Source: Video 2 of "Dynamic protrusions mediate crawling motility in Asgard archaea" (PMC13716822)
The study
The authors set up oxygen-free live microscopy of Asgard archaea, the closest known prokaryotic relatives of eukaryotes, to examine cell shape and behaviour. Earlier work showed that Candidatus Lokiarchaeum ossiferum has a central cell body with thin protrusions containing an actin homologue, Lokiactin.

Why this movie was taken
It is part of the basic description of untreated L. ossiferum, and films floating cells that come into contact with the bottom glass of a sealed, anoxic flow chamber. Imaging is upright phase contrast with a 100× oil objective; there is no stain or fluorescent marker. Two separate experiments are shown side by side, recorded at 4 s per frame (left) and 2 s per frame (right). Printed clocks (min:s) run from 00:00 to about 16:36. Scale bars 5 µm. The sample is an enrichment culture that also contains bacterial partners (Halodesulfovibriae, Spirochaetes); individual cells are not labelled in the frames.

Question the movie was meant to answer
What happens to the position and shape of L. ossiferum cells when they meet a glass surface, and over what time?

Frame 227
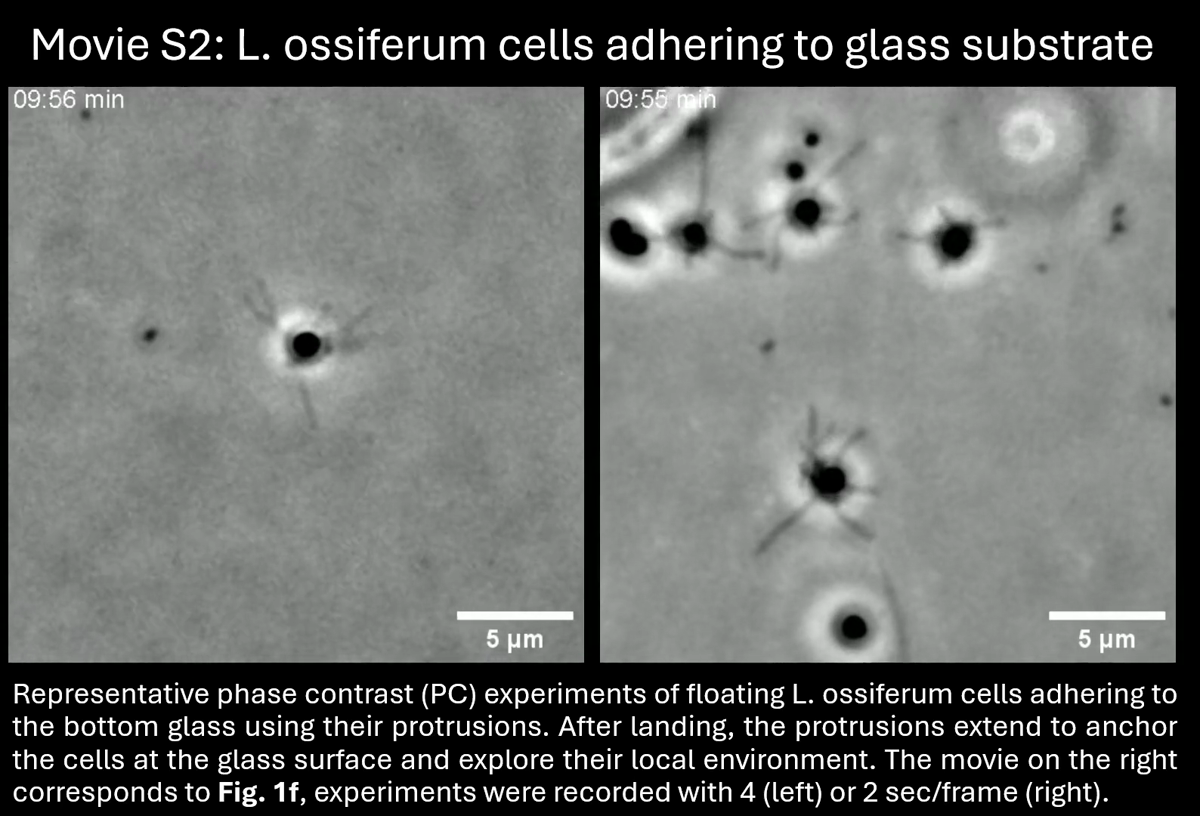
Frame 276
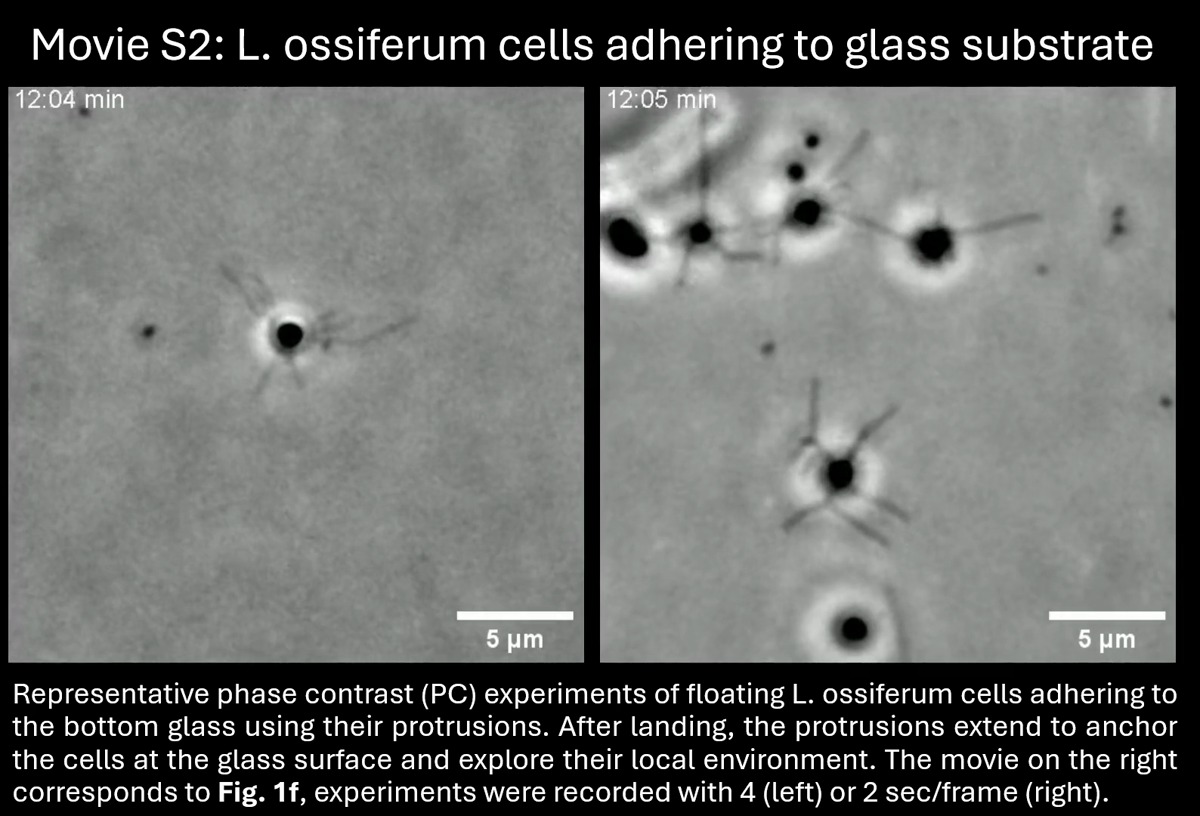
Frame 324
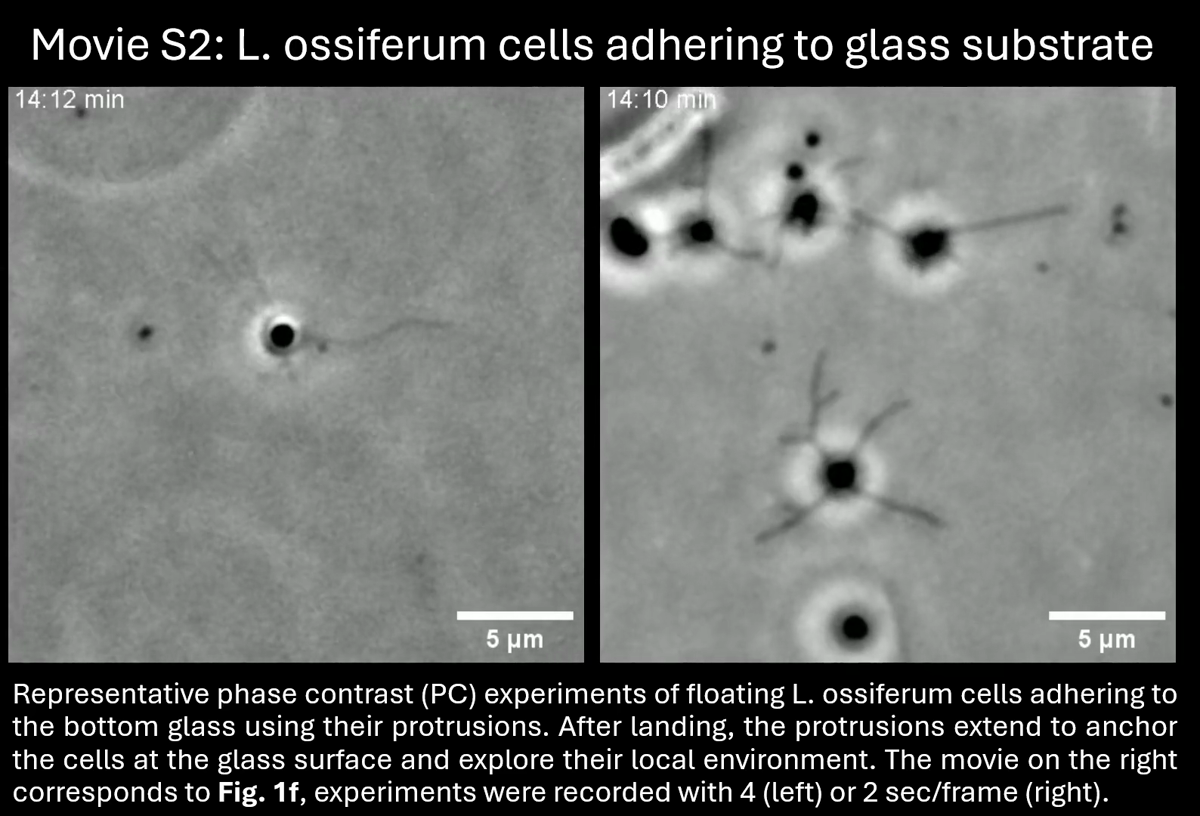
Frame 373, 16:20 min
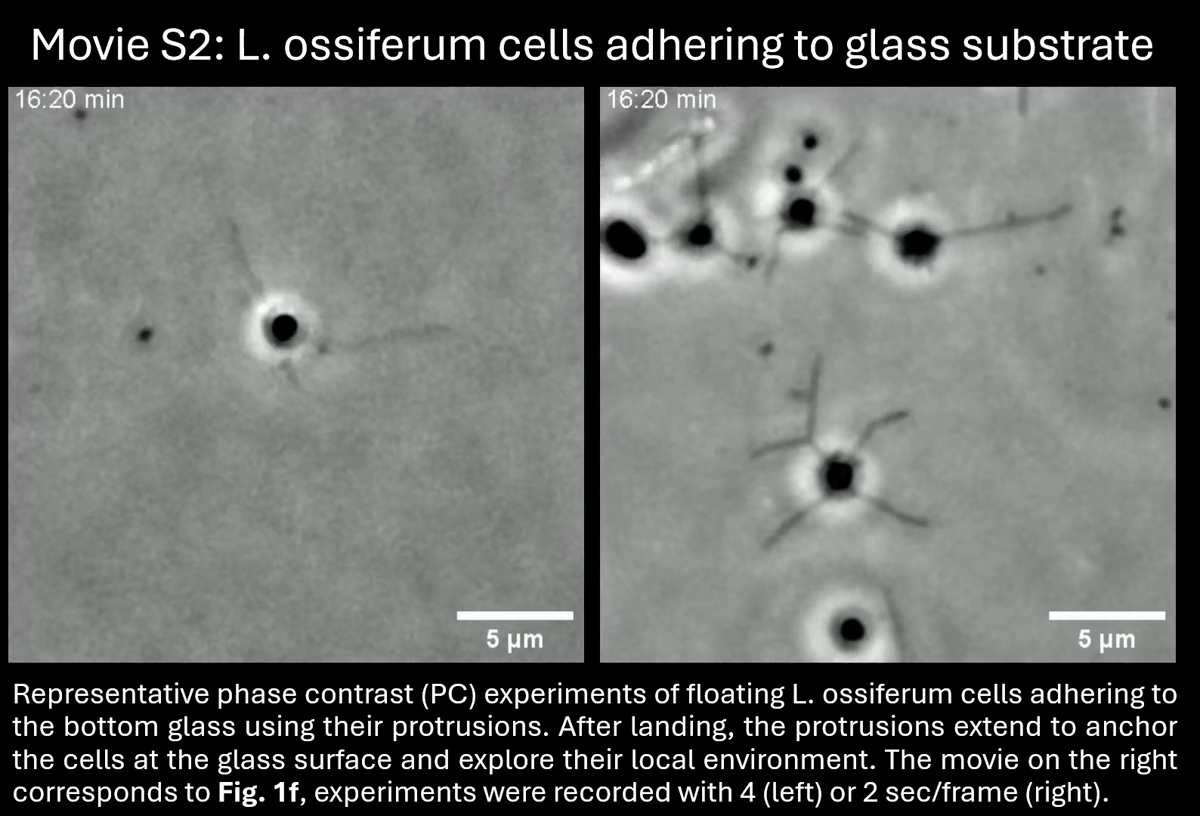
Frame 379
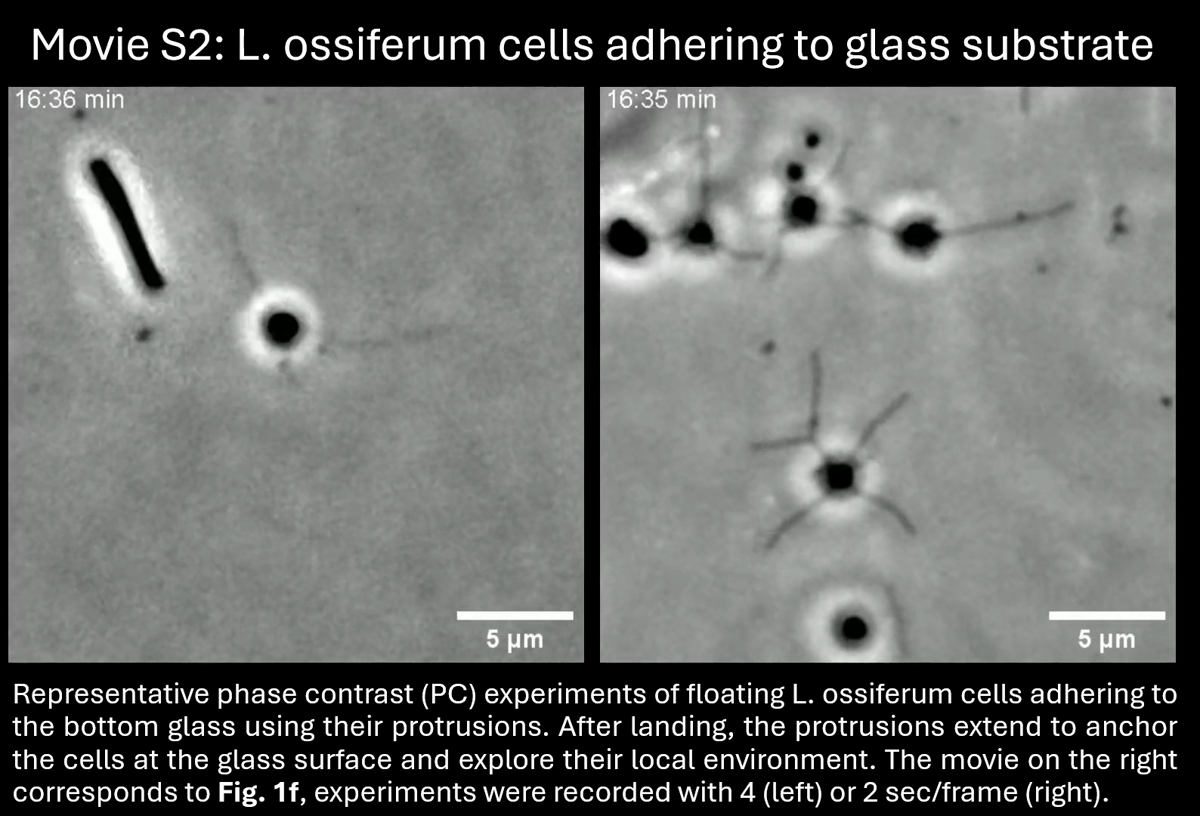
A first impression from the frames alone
A side branch travels out along a protrusion and returns, switching between bead and twig. Seen: a bead near the process base (to about 13:05) becomes a short twig. Its attachment point moves outward by roughly 2-3 µm by 14:30, lingers (14:40-16:05), then returns toward the body by 16:35. The body and the parent tip hardly move. The twig changes side and alternates with a compact dark dot. Known: fixed cells of this species show branched, bulbous protrusions, but these carry no dynamics. Inference: possibilities are a membrane tube or cargo carried along the shaft, two parallel processes zipping and unzipping, or a Lokiactin-linked branch that slides. Two-way movement of a branch point is not expected from simple tip growth.

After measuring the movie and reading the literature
Side branches can slide along Asgard archaeal arms
In two living Asgard archaea cells, a short side twig did not stay where it sprouted: its attachment point slid one to two and a half micrometres along the parent arm and, in the main movie, came back, while other branches stayed put or simply rode with the arm.

Not tested here: what the junction is made of and what moves it. No label, inhibitor case or tomogram of a sliding twig was available, and the source figures could not be viewed.

Lokiarchaeum cells carry thin arms that often branch. One would expect a branch to stay where it formed. In 2 of 4 branches measured, in two untreated cells, it did not.

In the main movie a short twig leaves the base of the upper arm, moves outward, lingers and returns, along one continuous kymograph track. Its centroid covers 2.7 um. A static dot is located to 0.04 um, although twig tilt adds error, and a neighbouring branch does not shift. The parent tip is less still than the first reader said: it extends 0.9 um and drops 0.7 um in one step shared with the twig. Yet tip-to-twig distance still changes by 2 um.

The bead-to-twig switch needs no change of material. Dots and twigs alternate at about the same place, and the twig flips sides between distinct frames. A pivoting rod seen end-on would be a compact dot; this is inference.

In Video 3, the inner of two twigs moves 1.6 um away from the tip in a few frames while the outer twig and arm length hardly change. The counterevidence is from the same arm: the outer twig mostly kept its distance to the tip as the arm grew, and later the two twigs held a steady gap. Carriage by the arm therefore contributes, and sliding is not universal.

Zipping of two processes is less likely but not excluded. The twig is about 1 um long both near and far from the base, and the shaft is no denser below it. However, the length was read by eye, the twig looked shorter in between, and the density control failed.

The best account is a mobile membrane junction. Step statistics are compatible with diffusion (38% of resampled walks reach the range), but the mean-square displacement flattens at longer lags and there is only one track, so active transport stays open. The clock gives 5 s per image, the legend 2 s.

The source text reports branching, growth and retraction, not moving branch points. Earlier work shows static branched protrusions. Sliding junctions are known in the endoplasmic reticulum. What remains new is the same kind of motion on an archaeal surface arm, in two cells. Fast membrane and Lokiactin imaging of a sliding twig, with and without inhibitor, would decide the mechanism.

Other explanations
1. Two parallel processes zipping. For: a travelling fork looks alike, and the twig does look shorter at about 348-361. Against: at 369 and 373, far from the base, it is again about 1 um long, as at the base, whereas a fixed-length second process would have been used up; the shaft is no denser below (ratio 1.02, IQR 0.96-1.07). The ratio has no valid control: the pre-twig control returned nan, no known double shaft was measured, and some frames exceed 1.1 (323, 327, 371). A second process that grows meanwhile is not excluded. About 0.12.

2. Conveyor: branch fixed on an advancing and retracting shaft. For: shared step at 369-371; S3 outer twig stays about 4.4 um from the tip as the arm lengthens. Against as sole cause: 2 um change in tip-twig distance in the main movie; inner S3 twig moves relative to the outer. Likely contributes; alone 0.08.

3. Active, Lokiactin-linked transport of a mobile branch. For: fast return (3.8 um/min), Lokiactin known in protrusions. Against: no step persistence in one track. No inhibitor test. About 0.25.

4. Separate particles or new twigs. For: free particles cross the field, and a one-frame dot at 363-364 may be one. Against: continuous path. About 0.05.

5. Drift, focus or duplicate frames: drift <=0.8 px, neighbour fixed, distinct frames used. About 0.02.

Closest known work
Nearest kind: PMC11494354 (opened by keyword): endoplasmic reticulum as an active liquid network, where tubule junctions slide under tension with a Brownian term. Same kind of motion; it is an internal eukaryotic network and mainly tension-driven, whereas here the side arm has a free end on the surface of an archaeon.

Nearest organism: PMC13716822 (source, opened) and PMC9834061 (opened by keyword): branched, constricted or bulbous L. ossiferum protrusions; the source adds growth and retraction, the 2022 paper is SEM and cryo-tomography without dynamics.

PMC2910478 (opened by keyword): filopodia move laterally along a lamellipodium edge; not a twig along a protrusion.

PMC11900186 and PMC7666715: title and opening only.

Left as new: measured sliding of a side-branch base along an archaeal protrusion, in 2 cells.

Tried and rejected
Zippering: density ratio and by-eye length speak against it, but the ratio lacks a control (nan) and length is orientation-limited. Pure conveyor: rejected as sole cause, kept as contributor. S3 skeleton tracking misses twigs, sometimes swaps identity (outer-to-tip range 0.75-6.0 um is inflated by this; the gap of 0.76 um at 293 and the weak inner detection at 237 are not relied on). Left-branch tip tracing noisy. Swinholide and M. peptidophilum: undecided. Not run: membrane or Lokiactin imaging, raw-rate frames (unavailable); tracking of the lower-left twig.

